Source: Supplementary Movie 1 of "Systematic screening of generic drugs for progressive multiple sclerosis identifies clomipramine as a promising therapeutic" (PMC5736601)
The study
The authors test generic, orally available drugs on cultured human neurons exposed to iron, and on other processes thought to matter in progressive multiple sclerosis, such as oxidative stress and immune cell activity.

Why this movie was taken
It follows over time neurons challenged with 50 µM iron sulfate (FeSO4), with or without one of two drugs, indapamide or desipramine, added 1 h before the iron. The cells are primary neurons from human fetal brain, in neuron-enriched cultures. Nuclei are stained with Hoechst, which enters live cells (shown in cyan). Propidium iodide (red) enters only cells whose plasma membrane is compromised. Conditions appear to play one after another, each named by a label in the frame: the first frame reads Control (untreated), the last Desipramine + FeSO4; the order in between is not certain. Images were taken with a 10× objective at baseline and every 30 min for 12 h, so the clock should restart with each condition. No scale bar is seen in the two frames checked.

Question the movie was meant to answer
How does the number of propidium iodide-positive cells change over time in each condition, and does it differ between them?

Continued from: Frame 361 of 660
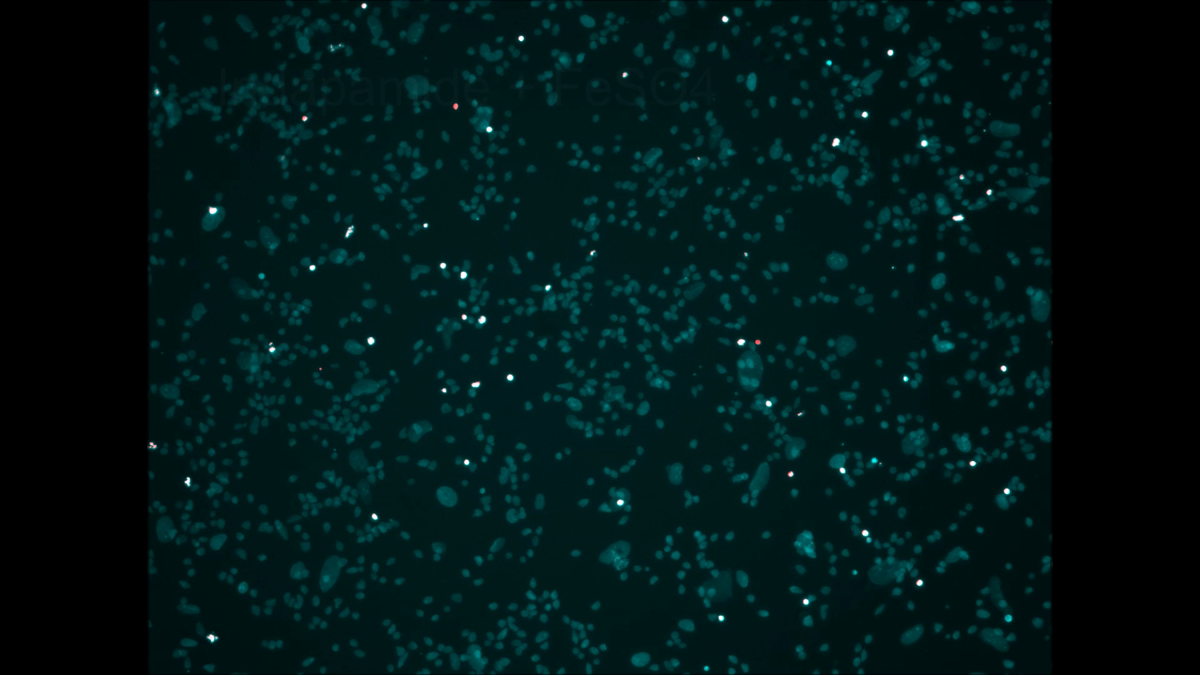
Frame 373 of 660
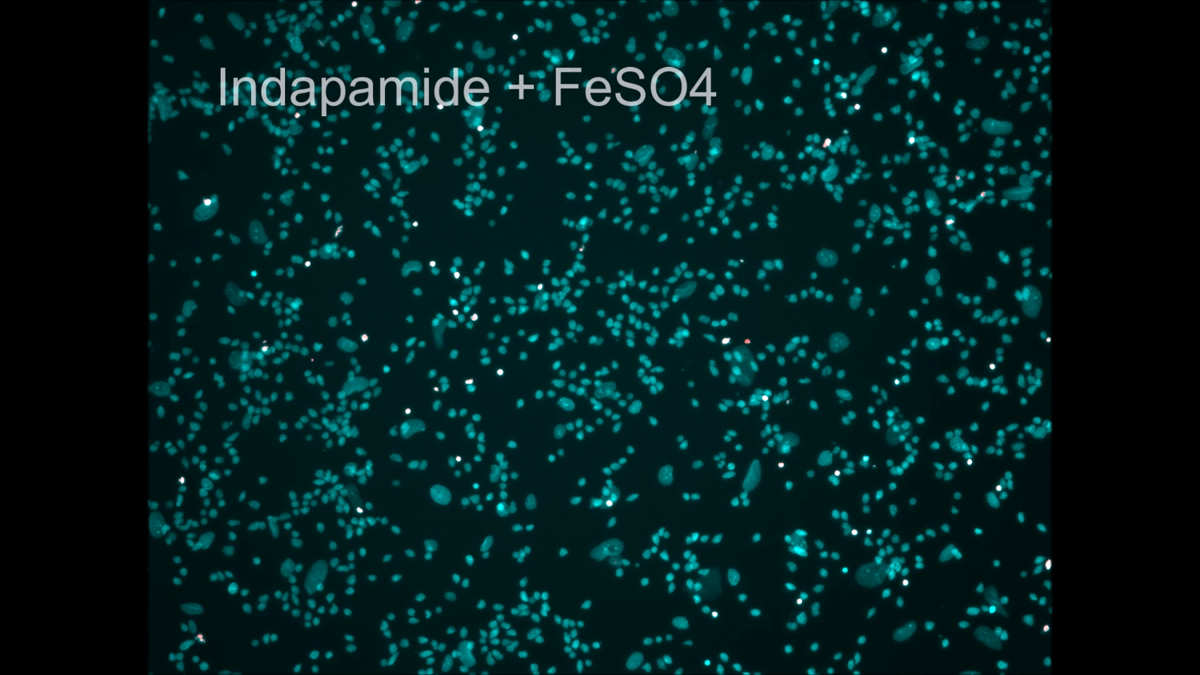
Indapamide-treated neurons keep their membranes sealed through the first hour after iron. Nearly all the propidium iodide-positive nuclei were already positive at baseline. At most a few scattered cells join them, including one small nucleus in the left half of the culture, and some apparent additions at the right edge only enter view as the field shifts. The large, probably non-neuronal nuclei still exclude the dye, but one of them, in the left-hand neuronal group, is replaced at 1 h by a rounder, brighter, granular nucleus, as if its chromatin were condensing for mitosis or death. Iron alone looked much the same at this stage, so this is the shared lag before rupture and not yet evidence of protection; the informative comparison starts at about 2 h, when the iron-alone count began to climb.

Hoechst brightens in two steps, matching half-hour samples, while sealed nuclei stay mostly oval. The same rise occurred in both earlier cultures, so it is probably dye loading, not an iron or drug effect. Several dead nuclei that carried mainly propidium iodide now show both dyes, the reverse of the earlier shift, so displacement of Hoechst by propidium iodide cannot be the whole explanation: the balance probably also depends on Hoechst loading and display scaling.

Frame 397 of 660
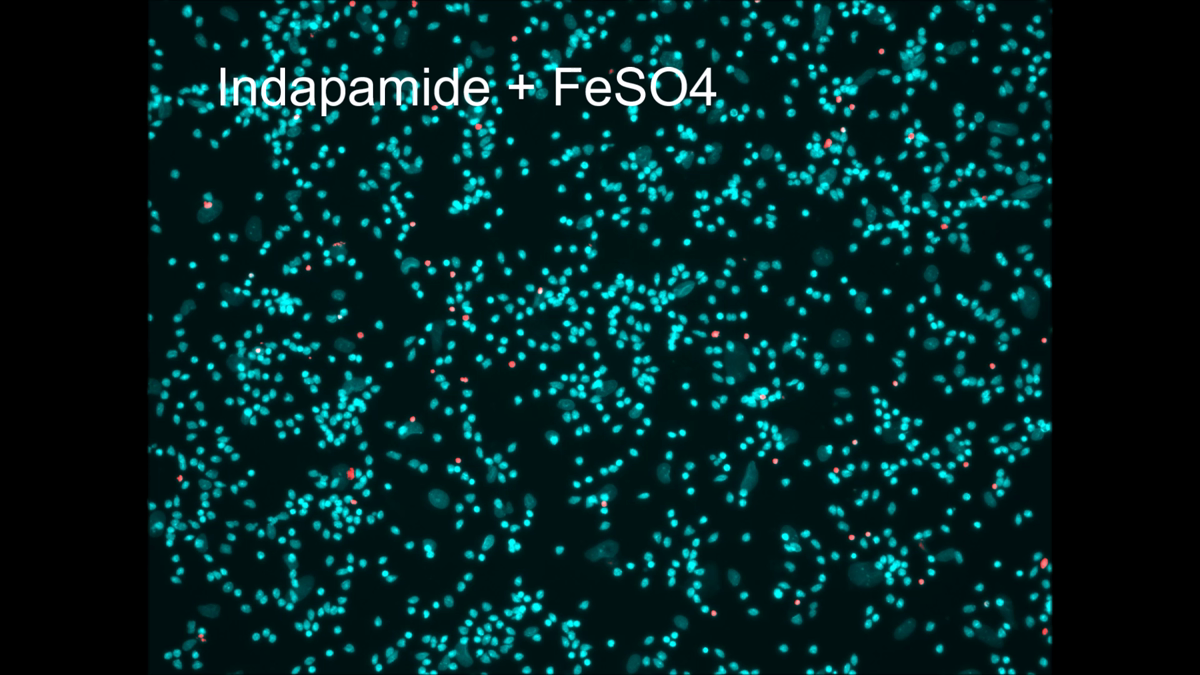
Indapamide-treated neurons still keep their membranes sealed at 3 h after iron. The propidium iodide-positive share barely moves, from 4.4% to 4.8%, and most positive nuclei date from baseline. Iron alone had already climbed from 7.5% to about 13.5% between 1 and 3 h, so this is an early hint of protection, though the losses still to come will decide it.

One death stands out, and it has a visible precursor. In the left-hand neuronal group, the round, granular nucleus that had taken the place of a large pale one becomes compact and Hoechst-bright at 1.5 h, dims at 2 h, and by 2.5 h is a lobed, strongly propidium iodide-positive body. A larger, probably non-neuronal cell has therefore probably condensed its chromatin, as in apoptosis or a failed mitosis, about an hour or more before its membrane failed. Its neighbours, including another large pale nucleus, stay sealed, so nothing is spreading. A few tiny nuclei newly carry both dyes, consistent with condensation-linked death.

Small neuronal nuclei become brighter, while large nuclei and the background fade. Dye loading alone would not dim the large nuclei, so display scaling probably contributes. Baseline dead nuclei shift back toward mainly propidium iodide over the same steps, again implicating scaling. Neuronal clumps also rearrange, so cells remain mobile.

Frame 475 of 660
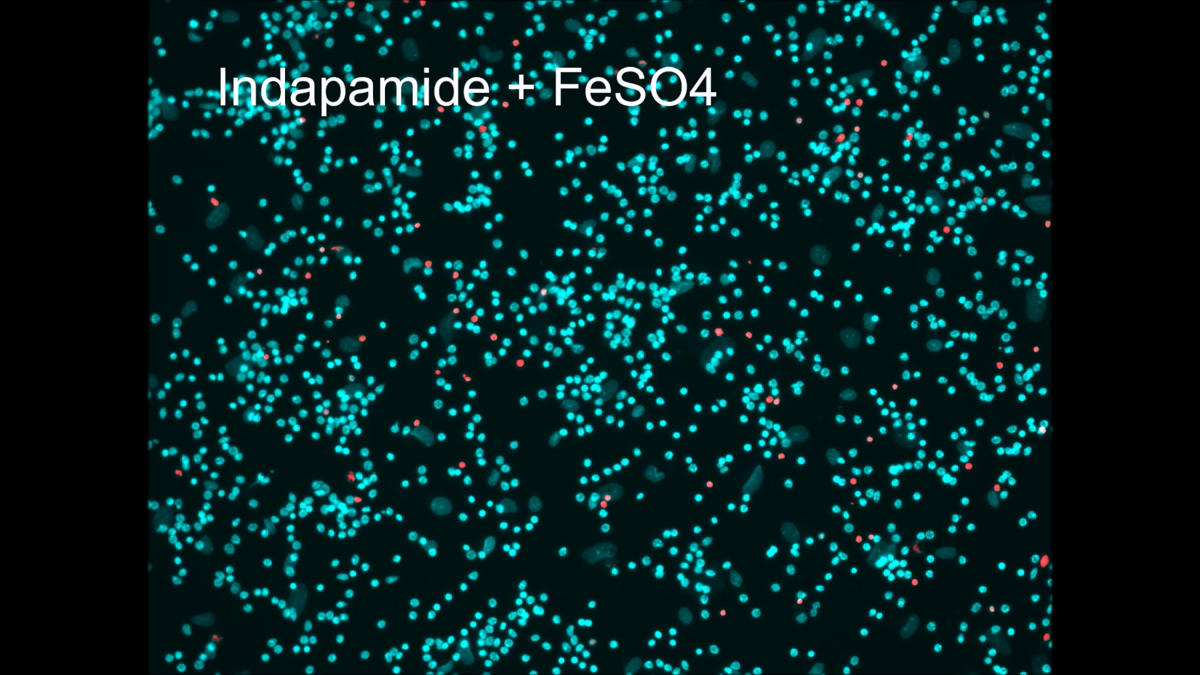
Indapamide-treated neurons largely keep their membranes sealed through 9.5 h after iron. The propidium iodide-positive count rises by only about a fifth, almost flat to 8 h and then faster at the end, leaving about 6% of cells positive. Iron alone had about 31% positive at the same time, and even the untreated control had 9%, so this is clear evidence of protection in this field, and no patch dies together. Radical scavenging could explain it, although lipid oxidation is not measured and these are single fields with different starting counts.

The neurons are not untouched. Between about 4 and 6.5 h, their oval nuclei become round, with patchy or rim-like Hoechst, and the cells nearly stop moving. Both the control and iron alone did this over the same hours, so the change is probably a shared response to culture or imaging stress. It neither depends on iron nor is prevented by indapamide, whose visible effect is on the rupture that follows.

Late on, many sealed nuclei become smaller and more evenly bright, as in the late control, so some may already be committed to die. Large nuclei still exclude propidium iodide.

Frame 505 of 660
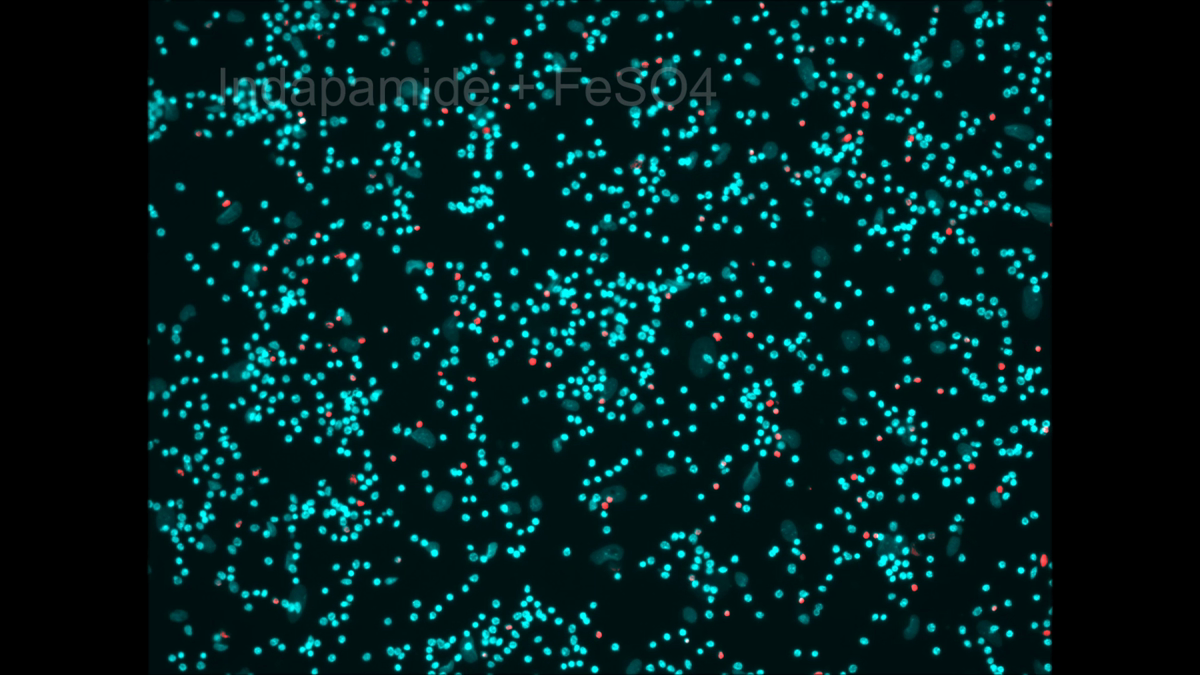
Indapamide-treated neurons are now losing membrane integrity faster, but the rise is late and modest. The propidium iodide-positive count grows by about three quarters between 9.5 and 12 h, with few additions at first and most in the last few time points. About 10% of cells end positive, against about 45% with iron alone and 18% in the untreated control. Protection has therefore held to the end, and this field finishes below even the culture that received no iron. Indapamide may also reduce the background losses, although variation between single fields could contribute.

The losses look more like the control's late background than iron's earlier rupture. New deaths are scattered singly, including several in and around the central neuronal group, and no patch fills in. Most involve small, Hoechst-bright nuclei that now carry both dyes, consistent with condensation before rupture. One faint, ring-like propidium iodide signal in the group above the centre is different, perhaps a larger cell with stained cytoplasmic RNA.

Many sealed nuclei lose their patchy texture, becoming smaller and evenly bright, so indapamide may delay some deaths beyond 12 h rather than prevent them. Large pale nuclei still mostly exclude the dye, unlike late in iron alone.

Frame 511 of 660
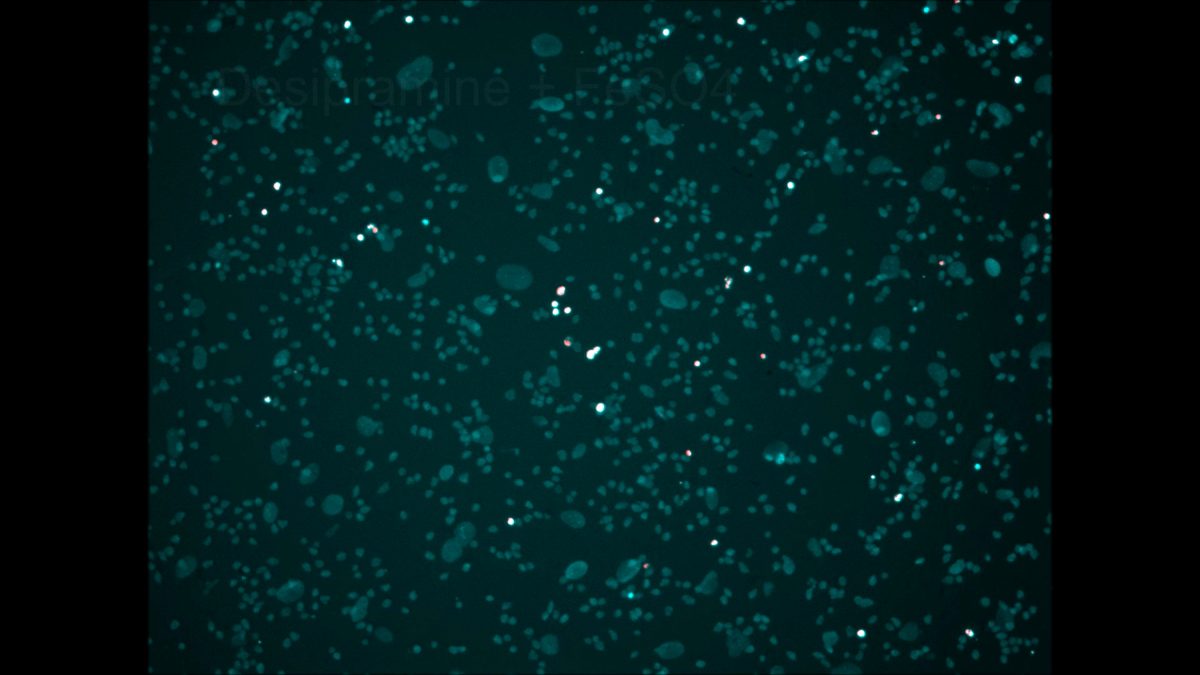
A new culture, given desipramine an hour before iron, replaces the indapamide-treated neurons, which gained no visible deaths before the switch. These neurons are apparently at baseline: nearly all are sealed, and their small oval nuclei are faint in Hoechst, as in all three earlier cultures at their start.

Only about 40 cells have lost membrane integrity, fewest of the four starting counts. Most have small, condensed nuclei strongly stained by both dyes, some in fragments, and several sit together near the centre, perhaps a group that died before imaging. A few equally compact, bright nuclei still exclude propidium iodide, consistent with condensation before rupture.

Field variation could explain the low count, so protection must again be judged by the rise. Desipramine is a cationic amphiphilic tricyclic that accumulates in lysosomes and inhibits acid sphingomyelinase in other work; whether either matters here is a guess. Large, probably non-neuronal nuclei are numerous and sealed, so glial iron buffering remains a possible confounder.

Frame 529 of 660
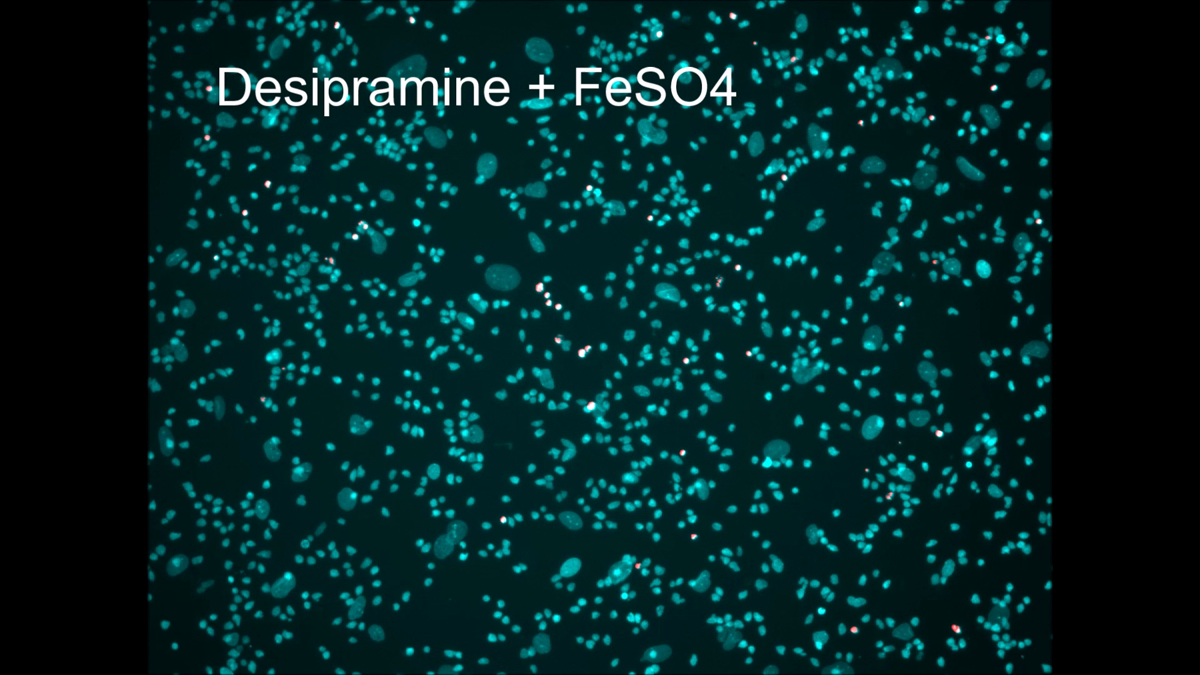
Desipramine-treated neurons keep their membranes sealed through what is probably the first 1.5 h after iron. Nearly all propidium iodide-positive nuclei, including the central group, date from baseline, and at most a few scattered small nuclei have joined them. Iron alone was similarly quiet about an hour in, so this is still the shared lag before rupture and says nothing yet about protection.

Some compact, Hoechst-bright nuclei still exclude propidium iodide after three half-hour steps. If they are dying, condensation can precede membrane failure by well over an hour, so the propidium iodide count lags behind death.

Sealed neurons stay oval to angular rather than rounding, and small shifts within their clumps suggest that they remain mobile. Hoechst brightens in half-hour steps while dead nuclei shift toward mainly propidium iodide, as in the other cultures, so dye loading and display scaling remain likelier than a drug effect. Large, probably non-neuronal nuclei also stay sealed.

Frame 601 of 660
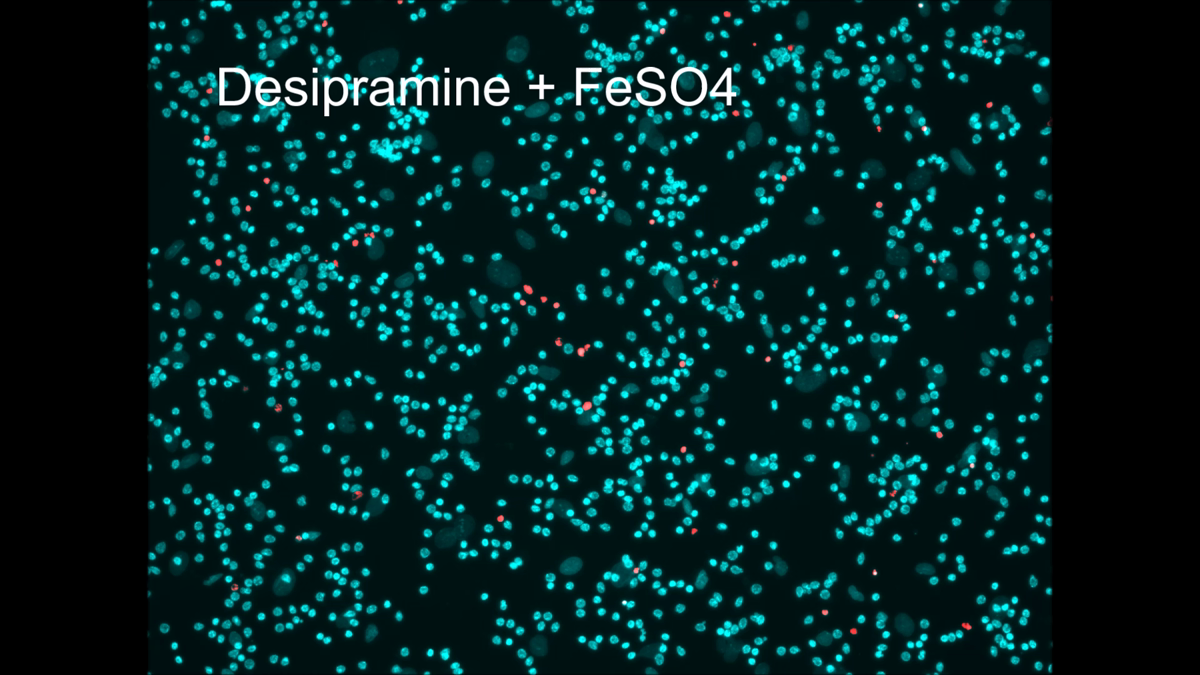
Desipramine-treated neurons largely keep their membranes sealed through 7.5 h after iron. The propidium iodide-positive count rises only slightly, with perhaps ten to fifteen scattered additions, so most positive cells, including the central group, still date from baseline. About 5% of cells are positive, like the control at this hour, whereas iron alone had reached about 26%, so this is clear evidence of protection in this field, though the late phase remains to be seen.

The neurons still respond to stress. Their nuclei travel and regroup early, slow between about 5 and 6.5 h, and become gradually rounder up to about 7.5 h, while Hoechst turns patchy or rim-like from about 5.5 to 6 h. The untreated control went through the same sequence roughly half an hour to an hour sooner, so this is probably a shared culture or imaging response rather than iron injury, and it does not commit a neuron to immediate rupture. Desipramine probably acts on the path to membrane failure, perhaps by limiting lipid damage or lysosomal injury, neither of which is measured here; whether it also slows the shared response cannot be judged from one field.

Large, probably non-neuronal nuclei look dimmer, probably from display scaling, but still exclude propidium iodide.

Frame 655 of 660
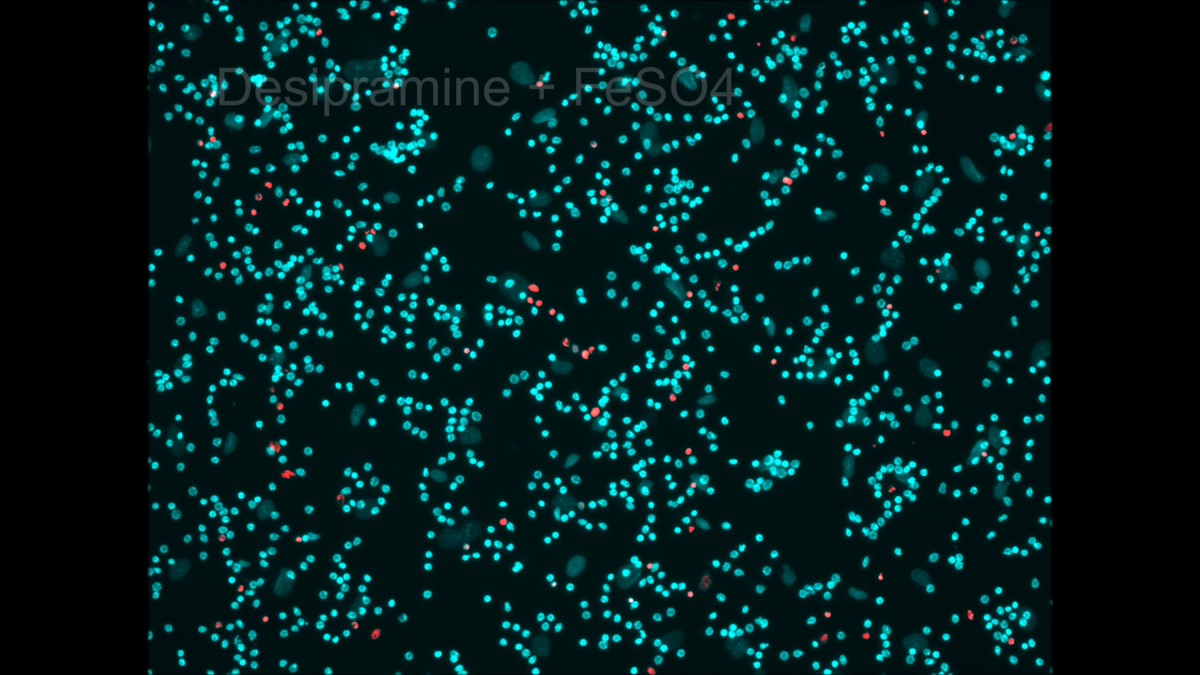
Desipramine-treated neurons mostly keep their membranes sealed as the series reaches 12 h, so protection lasts through iron's late phase. The propidium iodide-positive count rises by roughly half, gradually, but stays at about 8% of cells, against about 45% with iron alone, 18% in the untreated control and 10% with indapamide. Ending below the control suggests that desipramine also limits the late background losses, probably from culture or imaging stress, unless fields simply vary. The small gap between drugs does not rank them in single fields.

New deaths are scattered, and the old central dead group recruits almost no neighbours. Just to its left, a tiny, bright nucleus gains propidium iodide near the end, consistent with condensation before rupture, as in the control's background loss. Low in the culture, a pale oval nucleus larger than its neuronal neighbours admits propidium iodide in a mesh-like pattern within the first half hour and keeps its size, so it probably ruptured without condensing first. Nearly all large pale nuclei still exclude the dye.

Patchy nuclei mostly become smaller and evenly bright before many ruptures occur, so some sealed neurons may still die later. Desipramine therefore clearly delays membrane failure; permanent rescue and its mechanism remain untested here.

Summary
Neurons survive iron while ferritin and antioxidant repair keep their membranes intact; propidium iodide marks final membrane failure. Each condition runs from baseline to 12 h in half-hour steps. Most neurons started sealed: 3 to 5% of cells were already positive in three cultures and about 8% in iron alone.

Untreated neurons died very slowly to about 7.5 h, then faster, singly and often after nuclear condensation, probably from culture or imaging stress. With iron alone, rupture was flat for about 1.5 h, doubled the count by 4 h and reached about 45% of cells by 12 h, including one nearly wholly dead patch and some large, probably non-neuronal cells. With either drug given first, at least nine in ten cells stayed sealed to 12 h. In all four cultures, the control included, neuronal nuclei became round and nearly stopped moving at about 4 to 7 h, so that change is not a sign of iron injury. Lipid peroxidation probably links iron to rupture, and the drugs probably act before membrane failure, but neither step was measured.

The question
Propidium iodide-positive cells increase in every condition, but much earlier and further with iron alone. The control stays near 5% to 7 h, then rises to 9% at 9.5 h and 18% at 12 h (frames 73, 175, 205). Iron alone goes from 8% to 17% at 4 h, 36% at 10.5 h and 45% at 12 h (211, 259, 337, 355). Indapamide goes from 4% to 6% at 9.5 h and 10% at 12 h (361, 475, 505), and desipramine from 3% to 5% at 7.5 h and 8% at 12 h (511, 601, 655). Both drugs therefore end below the untreated control, as the movie's legend also reports.

The movie clearly shows the difference in these fields, but the percentages come from single fields with different starting counts and display scaling. It cannot rank the drugs, or show survival beyond 12 h.

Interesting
Both drugs end with fewer ruptured cells than the culture without iron. They may also block the late background death, so part of their benefit may not be specific to iron. The difference is clear here, but its meaning is moderately sure at best. Each drug without iron, in several fields and with unilluminated cultures, would test it.

Neuronal nuclei round up and movement falls over nearly the same hours in every condition, slightly later with desipramine. An untreated culture in the companion movie does the same by about 5.5 h. Hoechst, illumination or culture conditions are likelier causes than iron. The timing is fairly sure; the cause is not. Cultures without Hoechst, or imaged once at the end, would test it.

One iron-treated neuronal patch goes from a quarter to nine tenths dead between 4 and 10.5 h while similarly dense areas stay sealed, and in it three neurons touching an already ruptured large cell fail within one half hour. This could be ferroptosis passing through membrane contacts, as shown in other cells (PMC11947162), or shared local stress; confidence is low from one patch. Imaging every few minutes with a lipid-peroxidation reporter, with and without ferrostatin-1, would separate them.

Large nuclei mostly resist iron, but not completely: single ones rupture at about 3.5 and 5.5 h, and at least four more in the last 1.5 h, most without clear prior condensation. Glial antioxidant or iron-storage reserves may run out. The relative resistance is moderately sure, the identity is not. GFAP staining, ferritin and glutathione measurements, and purified neurons with or without astrocytes would test it.

